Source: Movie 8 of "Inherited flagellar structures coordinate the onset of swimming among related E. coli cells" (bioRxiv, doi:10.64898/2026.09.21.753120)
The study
The authors grow E. coli K-12 MG1655 in a mother machine, a microfluidic chip of narrow dead-end trenches (about 25 x 1.4 µm) fed by flowing medium. They follow flagellar gene expression, flagellar assembly and the onset of swimming, which is read as cells leaving the trench.

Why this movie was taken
It images a flagellar structure and late flagellar gene expression in the same cells. Top: mLemon-FliM, a tagged C-ring protein; foci mark hook-basal bodies. Bottom: PClassIII-sCFP3A, a transcriptional reporter (flgM promoter) of FliA-dependent late (Class III) genes. Both are shown in grey. Cells are in conditioned medium (filtered from a batch culture), in trenches without traps; no mutation is stated, so presumably wild type. Two recordings appear side by side, each with its own clock; the paper does not say how they differ. The left one is black by the last frame, presumably because it is shorter. Frames are 6 min apart, 0 to 468 min. Scale bar 5 µm according to the caption.

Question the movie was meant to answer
How do FliM foci and the Class III reporter signal change over time in the same cells, and how are the two related?

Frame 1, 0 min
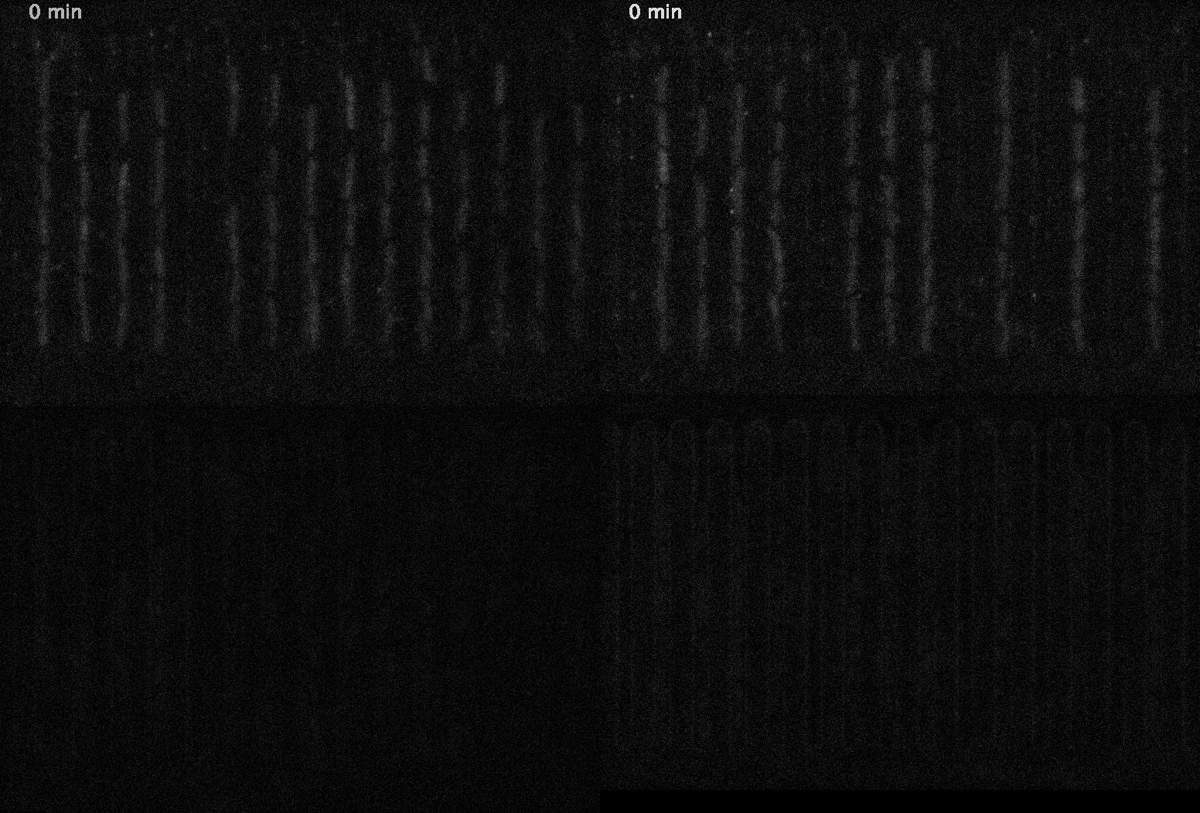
Each trench holds a single-file lineage of E. coli, fed by conditioned medium flowing past its mouth. From other work, FlhDC heads the flagellar cascade and switches on Class II genes, including those for hook-basal body parts such as FliM, and for the sigma factor FliA. FlgM holds FliA inactive until a hook-basal body is finished; the export apparatus then secretes FlgM, and freed FliA transcribes Class III genes for filament, motor stators and chemotaxis. This movie tests that checkpoint in single cells: mLemon-FliM foci should mark C-rings assembling at the membrane, and the PClassIII reporter should show when FliA becomes active.

At the start, the cells look pre-flagellar or nearly so. The mLemon channel shows faint, mostly diffuse signal along the cell bodies, with dim gaps where neighbours meet, fitting unassembled FliM at low level, though autofluorescence could contribute. Some cells are brighter than others, possibly from uneven Class II expression. A few specks, notably along one lineage in the right recording, could be early basal bodies, but one frame cannot separate them from noise. The Class III reporter shows no cell-shaped signal, so late genes appear off. Lineages still fill many trenches; apparently empty ones may hold no cells or very dim ones.

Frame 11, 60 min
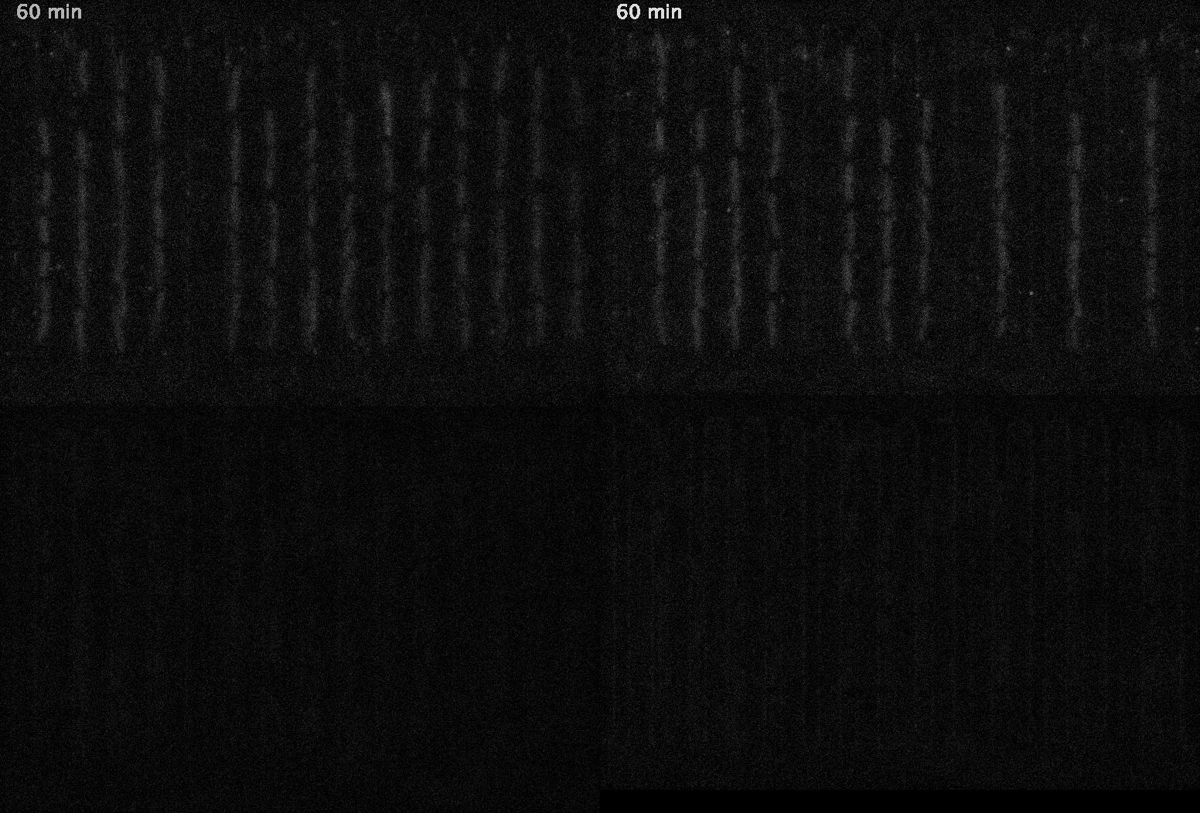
The cells are still growing and dividing without visible late flagellar gene expression. Growth pushes each lineage toward the open end: in the left recording, a brighter cell in the third lineage travels up its trench and is gone by 42 min. Steady displacement at the pace of its neighbours suggests it was pushed out, not that it swam.

Diffuse mLemon-FliM remains low and uneven. A bright cell in another left-hand lineage moves mouthward over about 50 min, apparently dividing on the way, so this brightness belongs to the cell and is not noise. It may reflect a brief burst of Class II transcription, diluted by growth, but I see no clear foci forming in it. The Class III reporter stays off, consistent with FliA still being absent or held by FlgM.

One earlier point weakens: a speck I considered a possible basal body sits at nearly the same trench position while cells move past, and another lies in an empty trench, so both are probably background.

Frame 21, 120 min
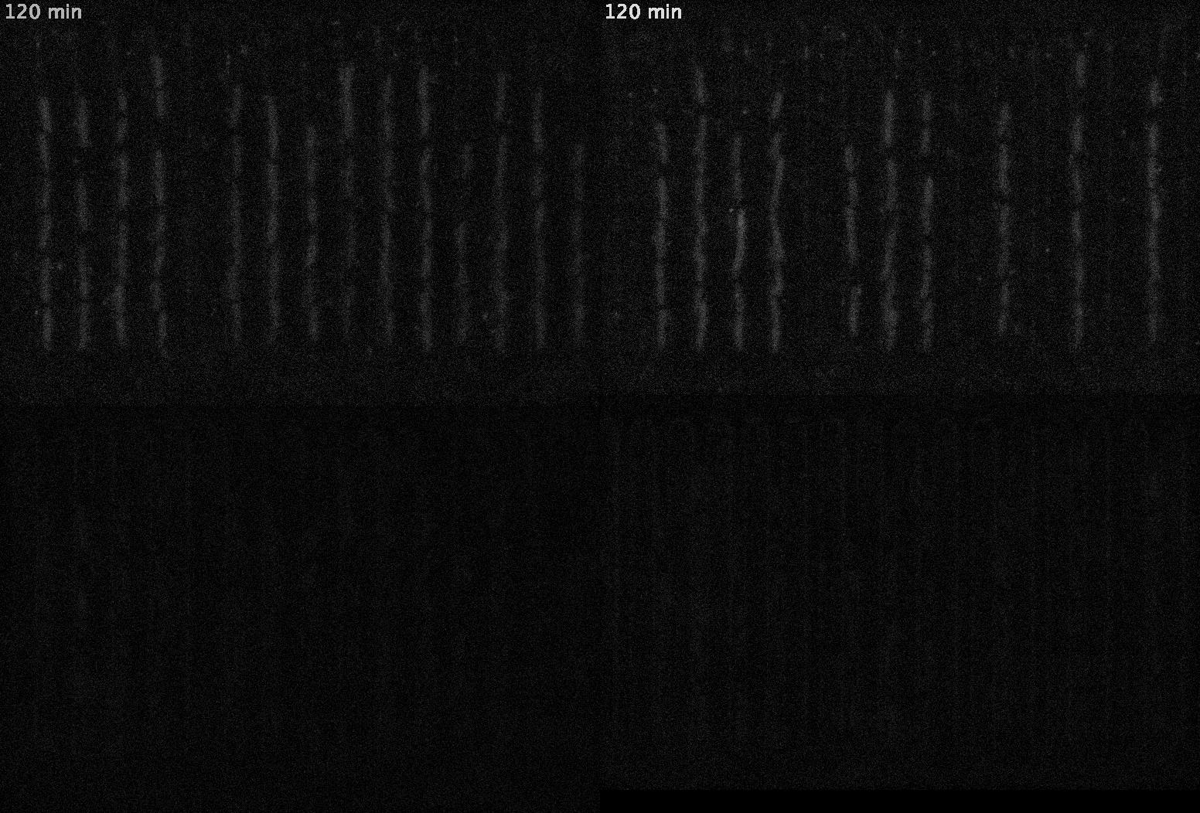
A few single cells are making more FliM, while most of the population stays pre-flagellar. In the third lineage of the right recording, a cell deep in the trench stands out slightly by 108 min. By 120 min, a cell a little nearer the mouth, probably the same one, is clearly brighter than its siblings along its whole length. That fits a pulse of Class II transcription filling the cytoplasm with mLemon-FliM before C-rings assemble, though one or two frames cannot show whether the rise will last.

Similar mild rises ran their course elsewhere. In the sixth and thirteenth left lineages, a cell in the mouthward half brightens from about 84 min, is carried toward the mouth with its neighbours, and is no longer seen after 102 min. These cells were probably pushed out by growth before any assembly could be judged.

The speck at the right third cell's mouthward end is not good evidence of a basal body: a similar speck has repeatedly appeared near that trench position while cells moved past, supporting the background reading.

The Class III reporter shows no convincing cell-shaped signal; a faint streak in the left recording's second lineage is too close to background to call. FliA therefore probably remains absent or inhibited.

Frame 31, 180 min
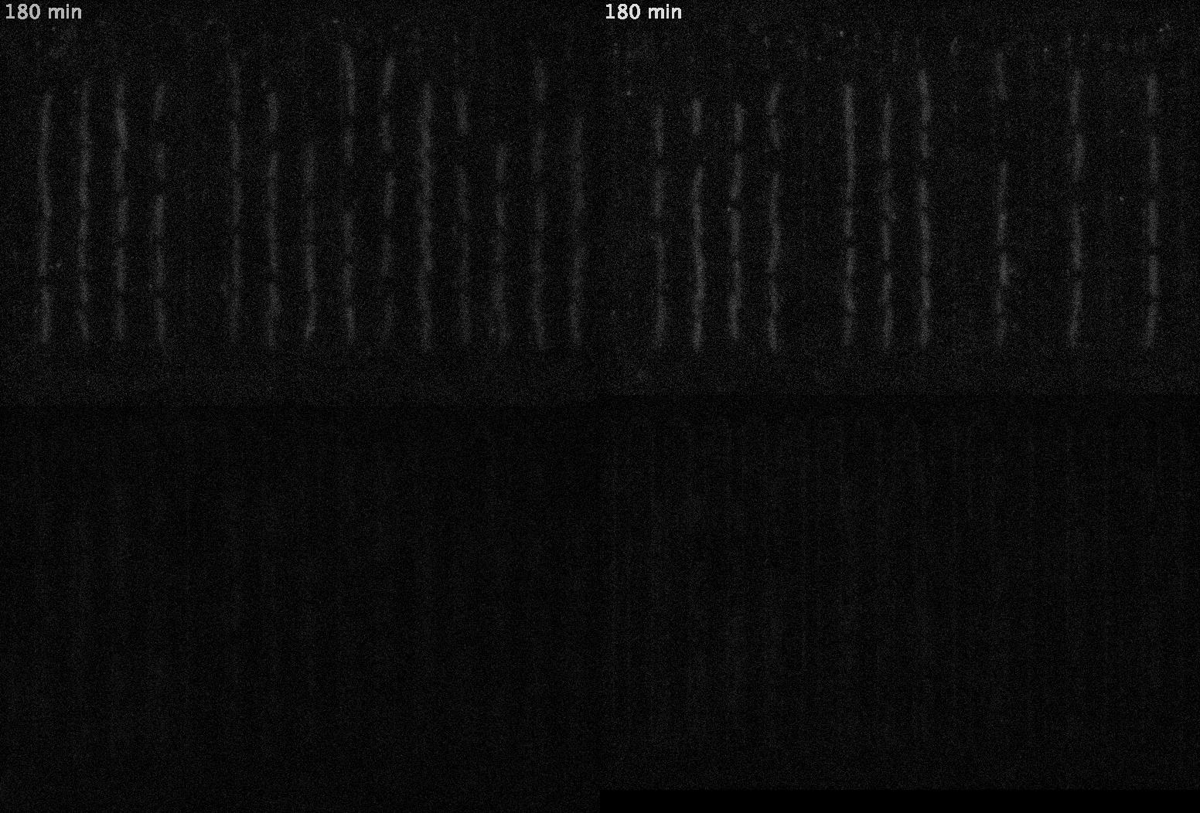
The flagellar cascade has not advanced: late genes remain silent and the lineages keep growing, dividing and pushing older cells toward the mouth. The brighter cell in the third lineage of the right recording did not begin a lasting rise. It moves mouthward through 138 min, and by 150 min no cell in that trench stands out as clearly. Its extra mLemon-FliM was probably a short Class II pulse that growth and division diluted, or the cell was pushed out; the spacing of frames does not separate these.

The speck beside it stays at the same trench position through 180 min as different cells pass, which strengthens the background reading. A brighter patch in a deep cell of the right recording's eighth lineage at 180 min could be clustering FliM, but one frame is not enough.

The Class III reporter shows no cell-shaped signal, so the cells give no sign of FliA activity. Trenches stay occupied, with no sudden emptying that would suggest swimming.

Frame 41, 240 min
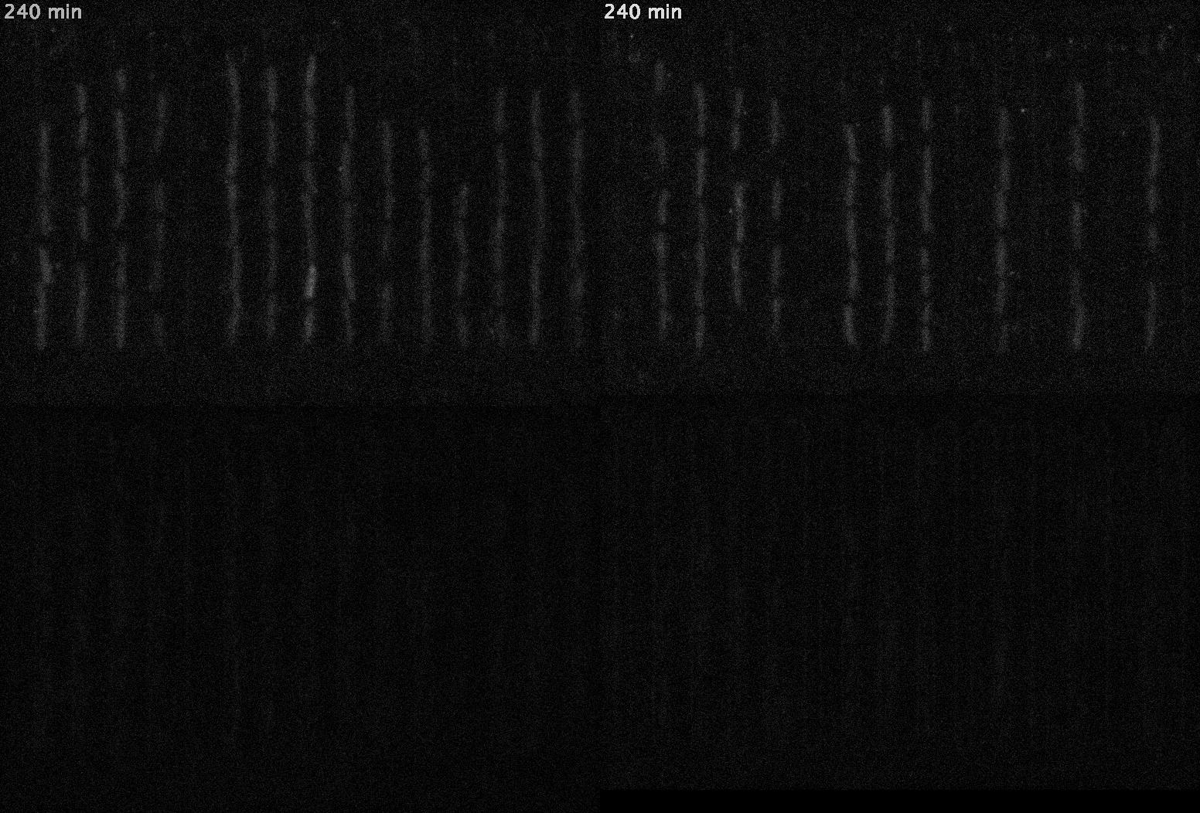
A dead-end cell in the left recording's seventh lineage is now making more mLemon-FliM. It resembles its neighbours at 210 min, is clearly brighter by 222 min, and at 240 min two cells occupy its place, probably its daughters. The mouthward one is brighter, which could reflect uneven inheritance or clustering of FliM. A Class II pulse is the likely cause, with basal-body assembly perhaps beginning, but no separate foci are resolved.

Milder rises run elsewhere. One in the left third lineage travels mouthward from 192 to 222 min, then fades or leaves. The brighter cell of the right eighth lineage did persist: it is carried slowly mouthward from 180 min, appears to divide around 210 min, and fades after 222 min without forming clear foci. Deep cells in the right second and third lineages also brighten patchily between 198 and 210 min, so Class II activity is intermittent across lineages. The Class III reporter remains silent throughout, so more FliM has not yet brought visible FliA activity.

The left eleventh lineage loses its mouthward half between 234 and 240 min, although its cells had dim FliM and no Class III signal. Flow or loose packing can therefore clear part of a trench without flagella, and sudden loss of mouthward cells alone is not evidence of swimming. By 240 min the right third lineage no longer reaches its dead end, probably another passive shift.

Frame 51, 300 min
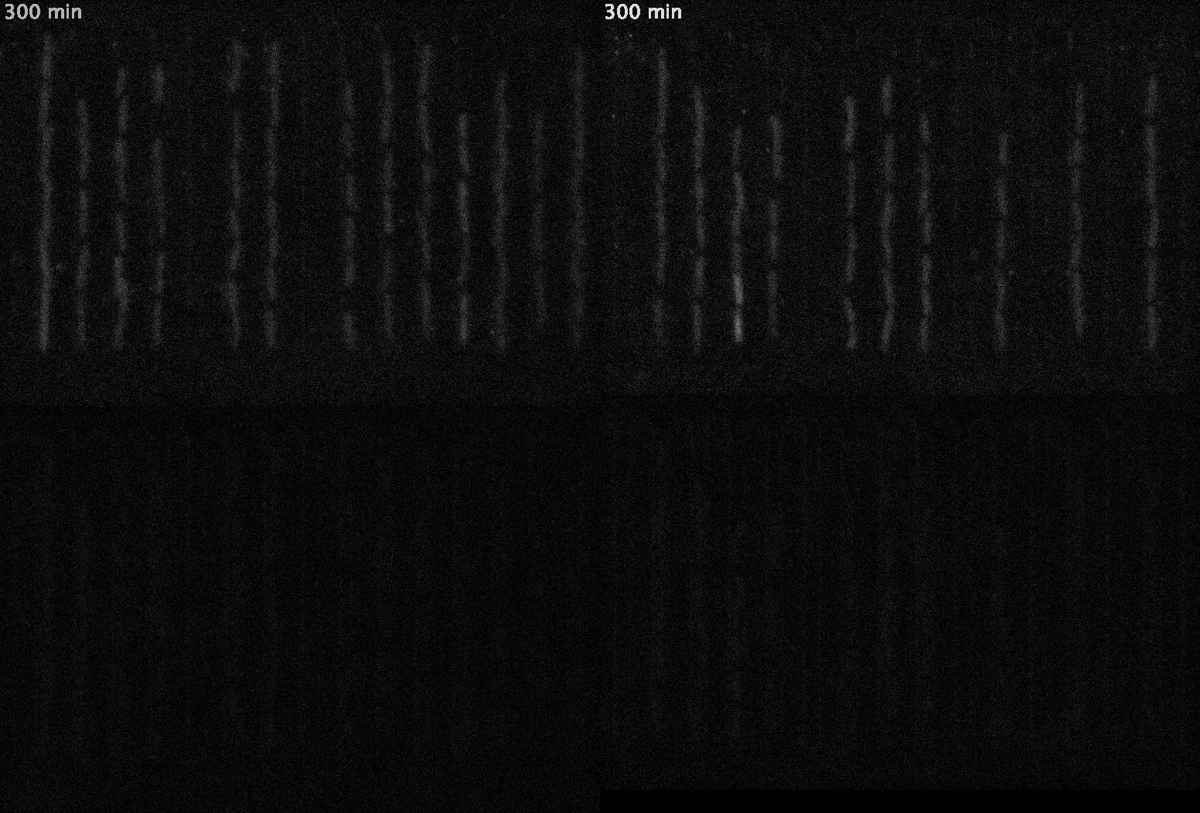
The left seventh lineage passes the late-gene checkpoint and leaves its trench. Its two dead-end cells keep brightening, and by 252 min small mLemon-FliM foci stand out in both, as expected of assembling C-rings. A faint Class III streak first covers the pair at 258 min. At 264 min the reporter is about three times stronger in both cells while their FliM is no higher, so late transcription has switched on rather than the cells simply looking brighter. In the same 6 min the pair has moved from the dead end to the mouthward half, with only one of three dim siblings still ahead of it. By 270 min the whole trench is empty. Growth cannot move dead-end cells this fast, and nothing was behind to push them, so they probably swam, driving the dim siblings out ahead. Flow could have helped, since it can clear mouthward cells, but it left dead-end cells in place in the left eleventh lineage.

In the right third lineage, FliM rises mid-trench from about 258 min and is strong near both mouth and dead end by 282 min. The mouthward bright cells are at the mouth at 294 min and gone by 300 min, while dead-end relatives stay bright, suggesting shared or inherited Class II activity. Their Class III signal stays within the range of dim siblings. The left eleventh lineage, growing back, shows a milder rise, also without Class III. Most other lineages stay dim.

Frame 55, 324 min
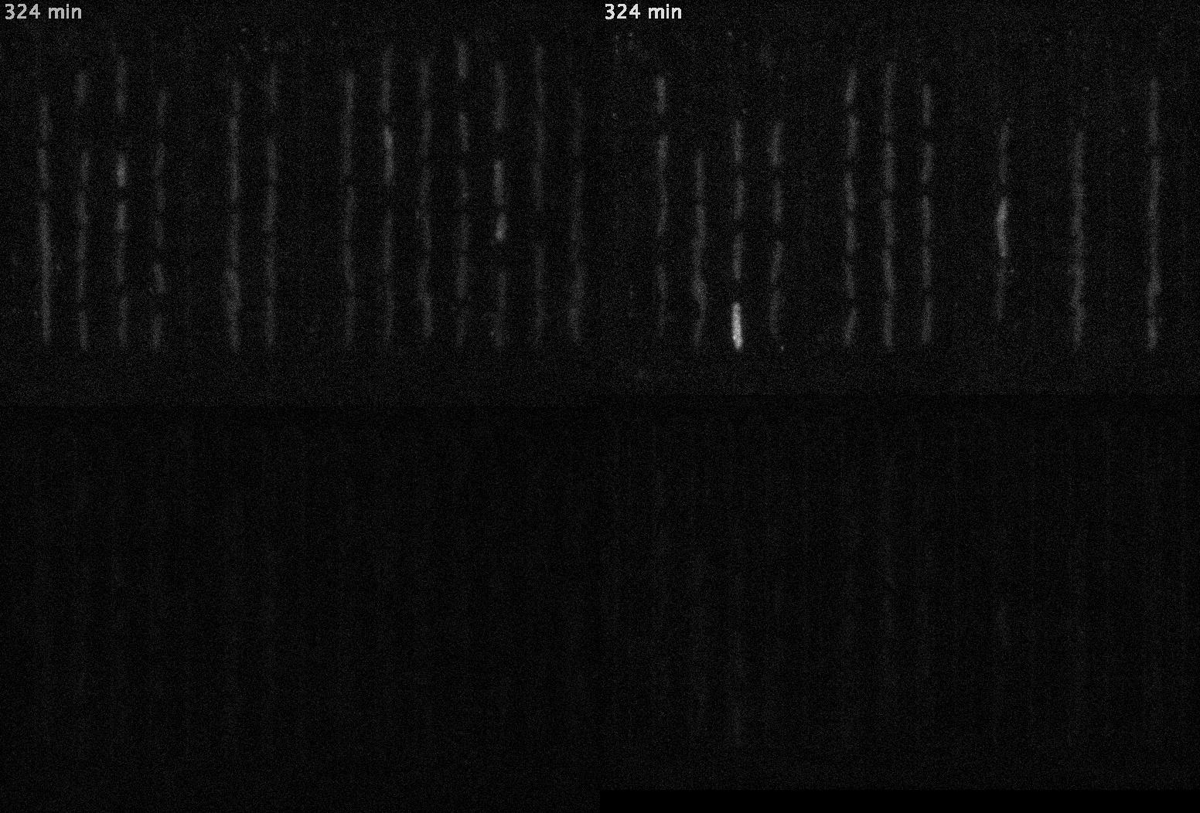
Class II activity is now splitting close relatives. In the right third lineage, the two dead-end cells are similarly bright in mLemon-FliM at 300 min, but the innermost keeps brightening through 324 min while the cell next to it dims toward the others. Growth could dilute a finished pulse in one cell while synthesis continues in the other. A few spots begin to stand out along the bright cell at 324 min, the first hint of C-rings there, though one frame is not enough to be sure. Its Class III signal is barely above that of its dim siblings, so FliA is not clearly active.

Milder FliM rises appear in the left third, ninth and twelfth lineages without Class III signal. In the left eleventh, the brighter cells are carried toward the mouth, and by 324 min only a modestly bright one remains there. They never gained Class III signal, so displacement by growing siblings explains this better than swimming.

A mid-trench cell in the right eighth lineage is brightening quickly. It is already slightly brighter than its siblings at 318 min, and its FliM signal above background is about 1.6 times higher at 324 min. That is fast for synthesis from a steady promoter, so a strong Class II burst is likely, with a change of focus perhaps adding to it. A very faint Class III streak matches it but is not yet distinct from background.

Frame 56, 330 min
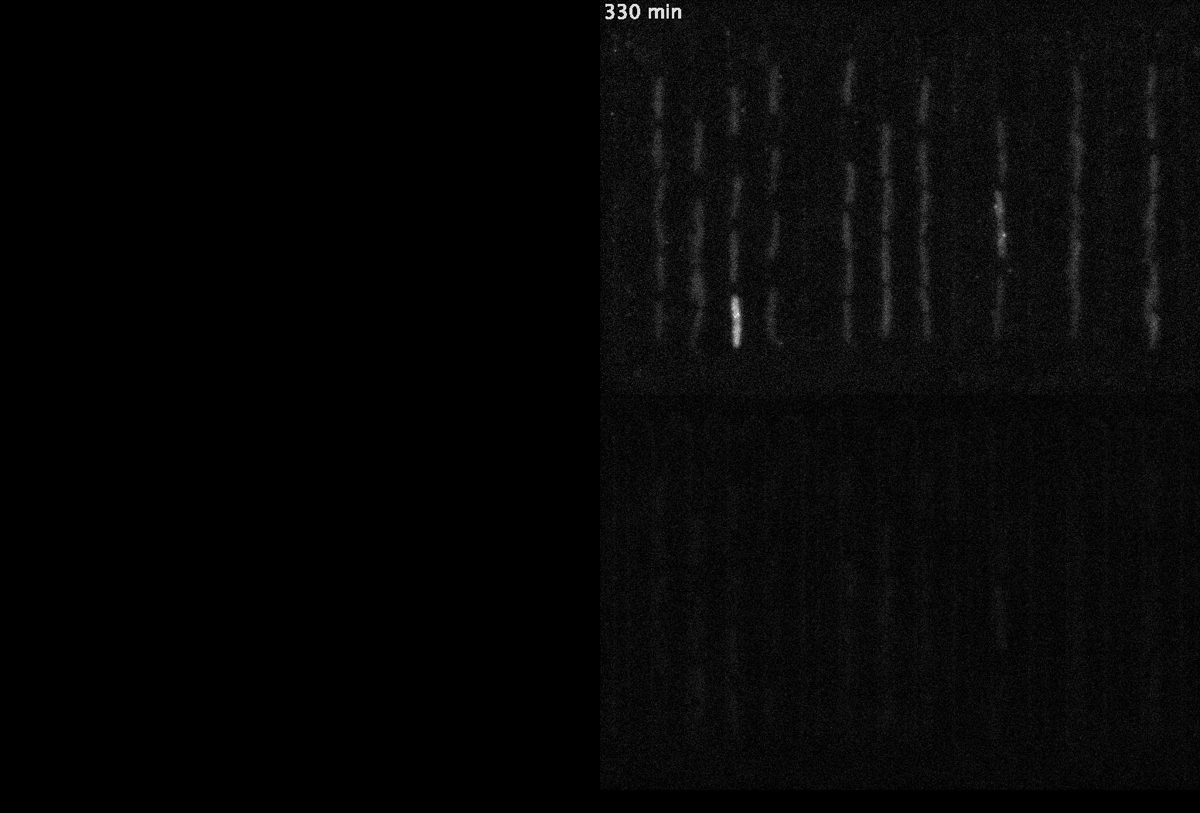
The middle cell of the right eighth lineage now gives good evidence of basal-body assembly alongside late gene expression. Its mLemon-FliM resolves into at least two small foci along the cell, while the signal between them looks weaker than at 324 min. That fits FliM being drawn from the cytoplasm into C-rings, although sharper focus could contribute. The matching Class III streak persists and now stands slightly above that of its dim siblings, so FliA is probably being freed in this cell. Foci and late expression thus become visible almost together here.

The innermost cell of the right third lineage has about twice as much FliM and is still brightening, and a spot near its dead-end pole is still present, yet its Class III signal is no stronger. Total FliM thus seems a poor predictor of late expression. That is expected if FliA release depends on completed hook-basal bodies, since a C-ring focus can mark a body that still lacks its rod or hook.

The left recording has ended, so its blackness is not cell loss.

